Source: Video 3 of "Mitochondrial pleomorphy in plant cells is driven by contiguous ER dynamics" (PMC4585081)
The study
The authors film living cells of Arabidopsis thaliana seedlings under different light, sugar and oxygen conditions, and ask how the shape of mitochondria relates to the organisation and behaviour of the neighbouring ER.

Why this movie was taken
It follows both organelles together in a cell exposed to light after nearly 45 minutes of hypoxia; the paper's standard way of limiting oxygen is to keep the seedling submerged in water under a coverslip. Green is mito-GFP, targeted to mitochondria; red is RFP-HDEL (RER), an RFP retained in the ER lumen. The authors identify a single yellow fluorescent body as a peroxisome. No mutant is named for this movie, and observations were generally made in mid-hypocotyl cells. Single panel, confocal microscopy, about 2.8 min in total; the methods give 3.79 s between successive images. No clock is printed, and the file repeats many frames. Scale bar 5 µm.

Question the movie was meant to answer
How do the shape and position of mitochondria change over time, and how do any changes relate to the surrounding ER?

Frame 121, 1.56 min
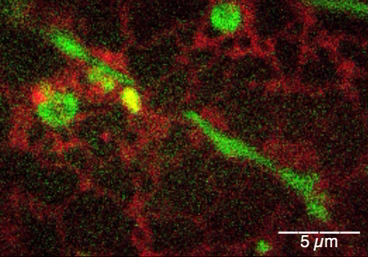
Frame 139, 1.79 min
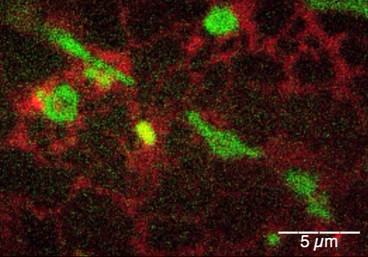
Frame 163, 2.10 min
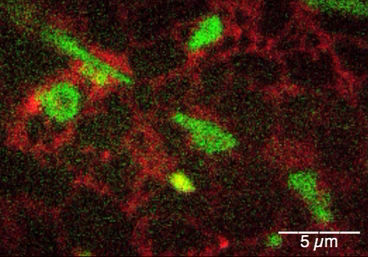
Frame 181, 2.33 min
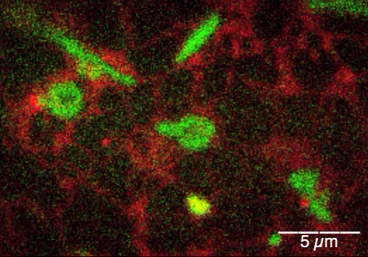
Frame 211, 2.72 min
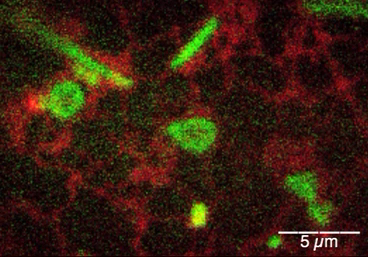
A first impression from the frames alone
A division product becomes a broad body with a dim centre, larger in outline than a simple solid ball should be. Seen: after the second break the fragment is a spindle about 5 µm long at 1.79 min. It rounds into a bulb by 2.33 min and is an oval about 3.4 by 2.3 µm with a dimmer centre at 2.80 min. By rough estimate its projected area grows from about 3.5 to nearly 6 µm². Known: surface tension alone would turn a released tubule into a compact ball with a smaller outline. Inference: the fragment flattens into a disc or cup, perhaps around ER, or it swells as oxygen or light conditions change. This would give a direct route from thread to the ring-like mitochondria already present at the start.

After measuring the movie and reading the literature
Cut mitochondrion rounds into a dim-centred body
One of three pieces of a stretched plant mitochondrion shortened within about a minute into a broad oval with a dim middle, perhaps a dented disc, resembling a ring-shaped neighbour that was there from the start.

One of the three pieces of this stretched mitochondrion, the middle one, becomes a broad oval with a dim middle. The count is 1 of 3 fragments, in one cell, and I found no repeat in three other movies. What the body is in three dimensions, and why it forms, cannot be tested here: there is one optical plane and no readout of potential or oxygen.

What is seen is firm. The file holds 37 real images. From frame 139 to 217 the fitted axes go from 5.0 x 1.5 to 3.1 x 2.3 µm, while the outline grows only from 4.9 to 5.5 µm². The first reader's growth from 3.5 to nearly 6 µm² is too large. The centre starts brighter than the rim (1.19) and falls to 0.72. A ring-shaped neighbour reads 0.72 late in the movie and a compact round one 1.00. Averaged images show a centre that is dim but not empty.

I infer a dented disc or shallow cup of roughly unchanged volume, about 55%. Treating the outline as solid requires volume to triple, yet summed green rises about 17%. A solid body or flat disc gives no dim centre and an open ring a far darker one; biconcave discs fit. But so does a hollow body with a thick wall, so swelling stays open at about 25%. The nearby ring does not swell, which argues against a cell-wide change.

ER wrapping is only hinted at. Red in the dim centre exceeds the rim by about 11 grey levels once the body has rounded; the neighbouring ring shows no such excess, and no ER strand is resolved.

Several results speak against generality. The upper-left fragment stays a rod and the right one irregular. In Movie 6, two rounding bodies never fall below 0.95. In Movie 2 the fragments stay rods.

The source paper already displays the event in Figure 3F,G and calls it snap-back to a nearly circular form. It separately shows torus-like and disc mitochondria under low oxygen, without joining the two or measuring the dim centre. The nearest mechanism in print is Miyazono 2018: uncoupled animal mitochondria shorten through a bulb-with-tail stage into indented spheroids that look like rings. Fukushima 2021 found donut-looking and vase-shaped mitochondria in dark-grown Arabidopsis.

What is left is small: a single filmed case, in a plant cell, of a division product going from thread to a dim-centred body.

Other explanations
1. Matrix swelling into a hollow, thick-walled spheroid (about 25%). For: rotational volume estimate rises about threefold; a shell with 0.7-0.8 µm wall gives 0.43-0.88, which includes 0.72; uncoupled animal mitochondria form dim-centred bodies with enlarged diameters. Against: the left ring does not grow over the movie (5.2 to 5.25 µm²), and mean green does not fall (105 at frame 139, 116 at 217). Not excluded.
2. Wrapping around ER as cause (about 15%; overlaps with the main explanation). For: red at centre exceeds red at rim by 10.8 ± 5.3 grey levels in frames 169-217, against 1.5 ± 3.6 before. Against: the left ring shows no such excess late (-10.6 ± 7.6), no ER strand is resolved, and ER above or below the plane would look the same.
3. Tilt or focus change of an unchanged body (about 10%). For: focus-like dip near frames 145-151. Against: signal recovers, the dim centre deepens afterwards over 9 images, and the tail is absorbed.
4. Solid ball plus noise or compression (under 5%). Against: compact-body control at 1.00 and 5-image averages.
5. True torus with an open hole (about 5%). Against: centre well above background.

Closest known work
PMC5762872 (Miyazono 2018, opened at passages), the nearest mechanism: in uncoupled mouse and HeLa cells, tubules shorten along their axis, a bulb absorbs the tubule, and ring-looking bodies form within minutes; volume EM shows discs or vase-like indented spheroids, 14.6% of vase-shaped ones containing ER. Same: bulb-with-tail to dim-centred body on the same time scale. Differs: animal cells, uncoupler, no fission.
PMC4585081 (source, opened): same event shown as snap-back, torus-like forms shown separately; not linked or measured.
PMC9010340 (Fukushima 2021, opened at passages): dark-grown Arabidopsis mitochondria include donut-looking bodies that "may be flat like an erythrocyte", discs, sheets and vase shapes. Same: species and form. Differs: sequence inferred over days.
Left as new: one filmed plant fission fragment going from thread to dim-centred body.

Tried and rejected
A repeat in Movie 6, claimed by eye, was rejected once measured: 0 of 2 bodies had a dim centre. A first centre/rim measure without smoothing or hole filling gave unstable values for rings (about 1.2 when the threshold cut out the hole) and was replaced; its first simulation had the same flaw and was rerun. Thin shells (0.05-0.47) seemed to rule out a hollow body, but thicker walls fit, so that exclusion was dropped. The first averaging script failed and was repeated. A general ER-in-the-hole claim was dropped because the left ring lacks it. Reading the top body as the same disc turned edge-on was rejected: the rod is twice as long as the disc was wide.

